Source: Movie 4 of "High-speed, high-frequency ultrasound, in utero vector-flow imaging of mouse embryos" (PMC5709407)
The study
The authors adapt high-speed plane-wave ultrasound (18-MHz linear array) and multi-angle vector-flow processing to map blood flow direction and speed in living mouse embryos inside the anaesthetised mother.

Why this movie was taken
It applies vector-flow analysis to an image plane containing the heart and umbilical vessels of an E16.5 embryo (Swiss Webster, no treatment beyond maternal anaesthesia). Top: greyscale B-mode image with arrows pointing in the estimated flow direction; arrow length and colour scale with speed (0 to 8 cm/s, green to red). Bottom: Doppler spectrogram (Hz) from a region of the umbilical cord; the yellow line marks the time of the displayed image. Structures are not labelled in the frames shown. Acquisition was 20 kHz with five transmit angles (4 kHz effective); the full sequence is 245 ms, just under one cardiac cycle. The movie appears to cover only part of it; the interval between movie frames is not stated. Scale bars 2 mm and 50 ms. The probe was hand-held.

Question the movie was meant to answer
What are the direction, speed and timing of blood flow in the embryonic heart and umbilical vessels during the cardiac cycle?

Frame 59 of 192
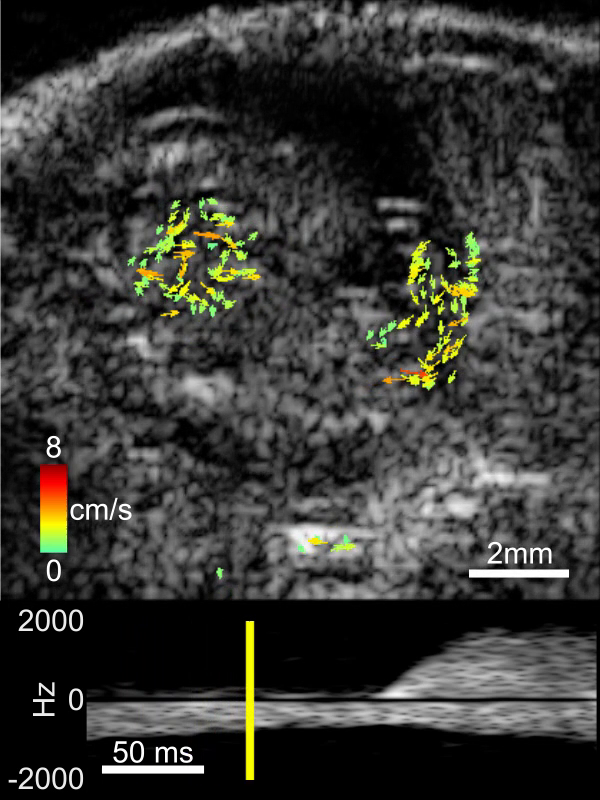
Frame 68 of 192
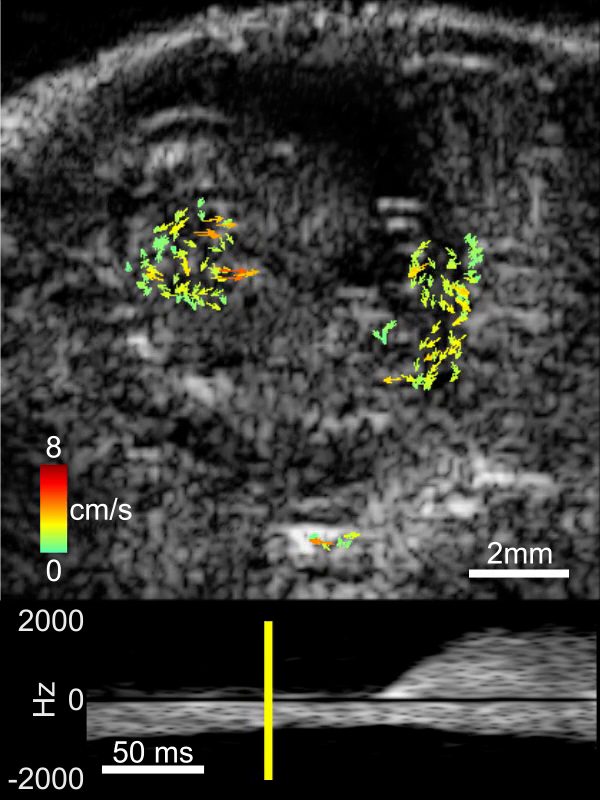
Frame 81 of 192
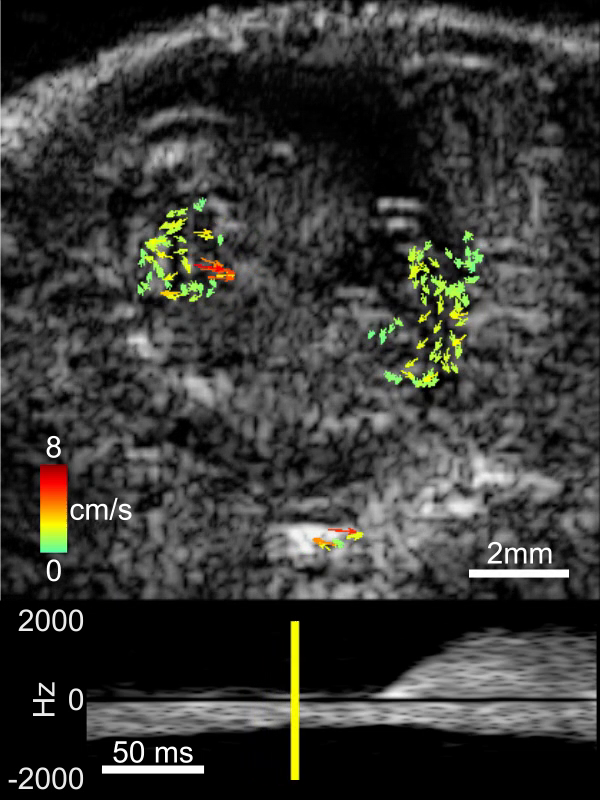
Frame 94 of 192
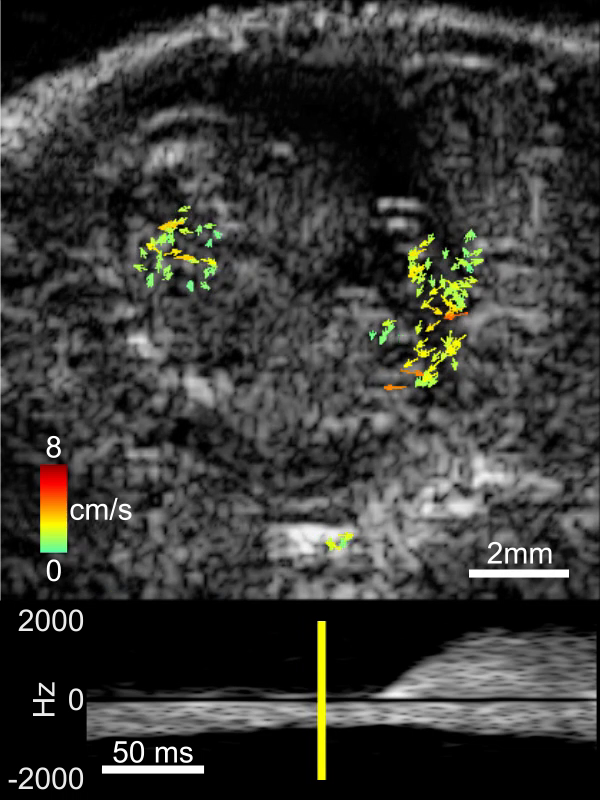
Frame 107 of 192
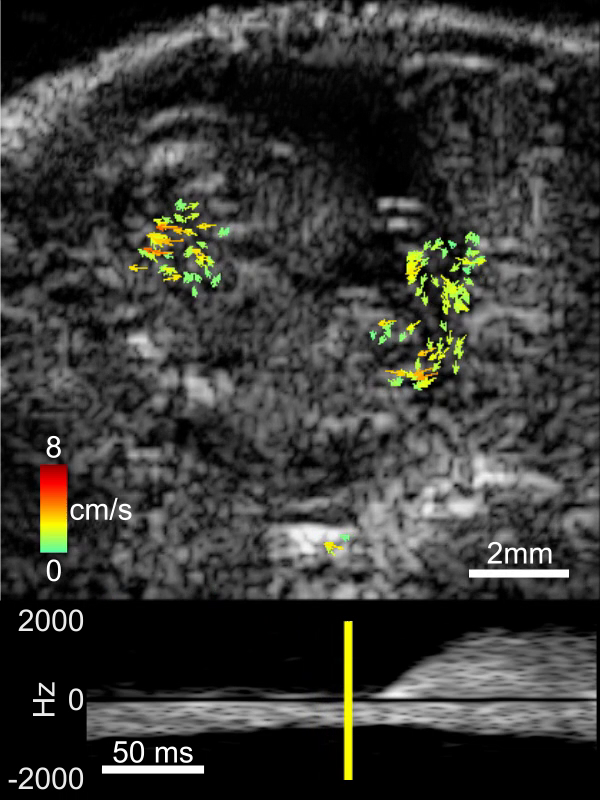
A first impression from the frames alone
Placental return slows briefly just as the late filling stream peaks, a possible atrial wave reaching the umbilical vein. Frames: the faster inward vectors at the vein's inner end shrink by about frames 66-71 and are missing at 77-82, when the rest of the vein also looks slower. The lower heart stream is at its 6-7 cm/s peak in those same frames. By 88-94 that stream fades and the vein and its inner-end vector recover. Established: atrial contraction can send a backward pressure wave into the fetal central veins. Inference: this dip may be that wave reaching the umbilical vein. It would independently mark the 81 ms stream as atrial-driven, which the notes could not decide. Against it, the mid-cord spectrogram shows only a smooth decline with no clear notch, so the wave may be damped before mid-cord or the dip may be vector dropout.

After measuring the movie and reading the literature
Brief dip in umbilical vein before the heartbeat
In the single recorded heartbeat of one near-term mouse embryo, blood in one bend of the umbilical vein slows by about a tenth to a fifth just as a late filling stream in the heart peaks; a weak pressure wave from the contracting atrium would explain it, but that cause and the wave's direction are untested.

The needed tests mostly could not be run or did not favour the claim: there is one beat in one embryo, no ECG, no labelled atrium, no measurable direction of travel and no clear repeat. What is left is a timing coincidence.

Blood returning through the umbilical vein is usually nearly steady. The first reader saw it slow as a late filling stream in the heart peaked, and proposed an atrial pressure wave. The heart stream does rise, from 2.0 to 5.2 cm/s (median), peaking at frame 78. Vein vectors fall by 18-20% at frames 77-79 and recover by 95. Frames are about 1 ms apart.

The reader's main evidence, the 'inner end' arrows, is poor: one to three arrows, nearly all lateral, shrinking rather than vanishing, and just as slow at frames 110 and 125 with no heart stream. Better evidence lies at the bend, where measures needing no lateral estimate agree. The spectrogram, said to have no notch, has its deepest at frame 79, about 10%, and colour flow falls 11-17% at frames 79-81. Yet colour flow shows this in only 3 of 13 rows along the vein. It does not confirm the mid-vein dip seen in vectors, and the row nearest the embryo is weak. Arterial-side arrows also slow, which suggests a shared estimation effect. The spectrogram gate sits at the same bend, so the agreement is between processing routes and not between independent samples. The cord does not shift in B-mode.

The order of events suits atrial contraction: dip at about 78, heart flow low at 90-99, arterial upstroke at about 122. An arterial squeeze would come later. The separate liver recording has a dip before arterial flow that is deeper in the intrahepatic vein (30-39%) than in the cord (8-11%). However, it comes about 28 ms after the authors' own candidate atrial pulse and about 70 ms before arterial colour, against 43 ms here, and deeper dips occur elsewhere.

The paper calls vein flow steady here and suggests atrial contraction only for the liver pulse; Figs 5 and 6 plot the notch without comment. In human fetuses, umbilical-vein pulsation at atrial contraction is established, mainly in disease. A weak atrial wave remains the likeliest single reading, about 45%, against local fluctuation or estimator error. It would be a mild mouse case of a known phenomenon, and it does not independently identify the heart stream as atrial.

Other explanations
1. Local speckle or spectral fluctuation on the slow venous decline, about 25%. For: one beat, about 10% in the gate, 3 of 13 rows, windows autocorrelated, time and place chosen beforehand. Against: coincidence of three estimates at the bend, though from shared echoes. 
2. Lateral-estimator error, clutter filtering or arrow dropout, about 20% as the whole cause, and very likely enlarging the vector dip. For: +/-10 degree steering constrains lateral flow weakly; tip dip nearly all lateral and recurrent; arterial arrows dip together; colour flow does not confirm the mid-vein. Against: colour flow and spectrogram at the bend need no lateral estimate. 
3. Arterial pulsation squeezing the vein, about 5%. Against: the dip ends before the arterial upstroke at about frame 122. 
4. Bulk, wall or out-of-plane motion, about 5%. Against: in-plane B-mode shift no more than 0.05 px; out-of-plane motion untested.

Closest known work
Nearest: PMC2864890 (opened), human hydropic fetuses; single umbilical-vein pulsations corresponding to atrial contraction, defined as a fall of more than 15%, transmitted through the ductus venosus. Same kind of event; differs in species, disease, intra-abdominal site. Left as new: only a possible, milder example in the cord vein of one normal mouse embryo. 
PMC5709407 (source, opened): atrial pulse suggested in liver; cord vein called steady. 
PMC13607996 (opened): normal early human cord vein has low-amplitude oscillations, larger toward the fetus, attributed to arteries and placenta; different mechanism. 
PMC5863249 (opened): ductus venosus review; forward flow falls in atrial systole. 
PMC9221754, PMC8489040: search abstracts only. 
Searches in checks gave no open mouse paper resolving such a notch; absence there is weak evidence, as older mouse Doppler papers lie outside the collection.

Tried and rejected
First colour calibration truncated the speed bar and some regions in checks were misplaced; redone in a check. Wave travel: no usable delay. An outward-fading gradient: claimed in my first draft, now dropped, because the row nearest the embryo is weak. Bulk in-plane motion: rejected. Movie 1's largest venous drop (about frame 158) goes with loss of coloured area and was not counted. The Movie 1 search window (frames 30-48) was chosen after seeing the trace, so its dip is exploratory.

